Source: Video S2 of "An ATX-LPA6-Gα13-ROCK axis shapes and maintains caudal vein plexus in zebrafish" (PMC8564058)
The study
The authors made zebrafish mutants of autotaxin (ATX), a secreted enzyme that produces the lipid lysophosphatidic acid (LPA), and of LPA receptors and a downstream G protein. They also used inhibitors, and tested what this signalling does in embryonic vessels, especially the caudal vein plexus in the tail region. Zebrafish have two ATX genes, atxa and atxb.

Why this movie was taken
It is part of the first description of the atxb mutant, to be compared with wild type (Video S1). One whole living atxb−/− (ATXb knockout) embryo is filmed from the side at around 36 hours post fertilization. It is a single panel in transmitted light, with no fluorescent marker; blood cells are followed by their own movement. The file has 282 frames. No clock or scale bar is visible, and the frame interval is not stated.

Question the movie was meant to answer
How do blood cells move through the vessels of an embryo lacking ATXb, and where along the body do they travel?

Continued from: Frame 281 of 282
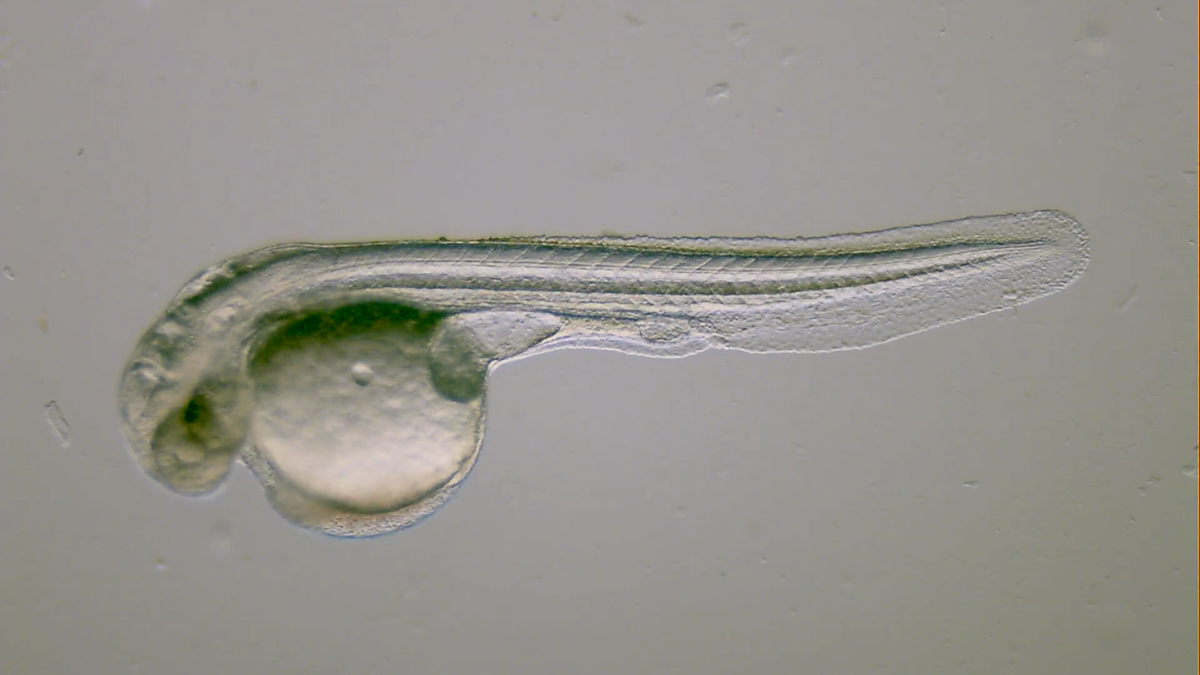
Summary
The heart beats regularly throughout, about once every 14.8 frames and about nineteen times in the film. At 30 frames per second that would be about two beats a second, near the 112 per minute reported at 30 hpf (PMC6026200), but the frame interval is unstated. Red cells run tailward in the dorsal aorta, turn in the tail, and return through a broad channel where the caudal vein plexus should lie and then the posterior cardinal vein. Aortic cells cover roughly 4–6% of the embryo's length per beat over most of the trunk, trunk-vein cells about 3–4%, and tail-channel cells only about 1–1.5%. These directions hold throughout, for example in frames 39–61, 61–79, 182–204 and 204–224.

A tinted, granular pool of probable red cells lies under the front of the yolk. It rocks with each heartbeat, but most of its visible cells creep less than one grain's width over the whole film. Body and vessel layout do not change, as expected over so short a time.

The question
Blood cells do circulate: down the aorta, around a turn about 37% of the way from vent to fin tip, slowly back through one wide tail channel, then faster through the trunk vein. No moving cells are seen farther back, although compression could hide sparse ones. Many other cells sit nearly still before the heart, and how returning blood passes them is not resolved.

The presumed wild-type companion (Video S1) differs. Its blood turns about 65% of the way along the tail, runs through a mesh around several still islands, fills the aorta more densely and leaves only a thin layer under the yolk. The contrast fits a plexus that has not divided, a shortened tail loop and pooling before the heart when ATXb is missing. It is one embryo against one, genotype rests mainly on file order, and neither film shows the endothelium or LPA, so the cause is inferred.

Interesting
1. The tail channel is undivided and slow. LPA loss could directly prevent or undo plexus division. Alternatively, weak flow could be the cause, since slowing the heart in other embryos leaves a smaller plexus without pillars (PMC6026200). I am confident of the single stream, not of cause and effect. Imaging labelled endothelium with blood before and after flow begins, in mutants and in wild types with matched low flow, would separate them.

2. Red cells pool under the yolk while the trunk flows. Weak pumping or a malformed venous inflow are both possible. The heart takes 14.8 frames per beat here and about 11.7 in the companion, so it would be about a fifth slower if the frame rates match. I am fairly confident of the pool and low on its cause. High-speed heart imaging and labelled common cardinal veins would test this.

3. The yolk extension is a short wedge, with a small oval body near the vent; the companion has the usual long cylinder. Altered yolk shaping or individual variation could explain it. I am sure of the shape only. Measuring genotyped siblings, with atxb RNA rescue, would test a link. The pale eye and trunk are largely shared with the companion, so PTU or the fish line is likelier than delay.

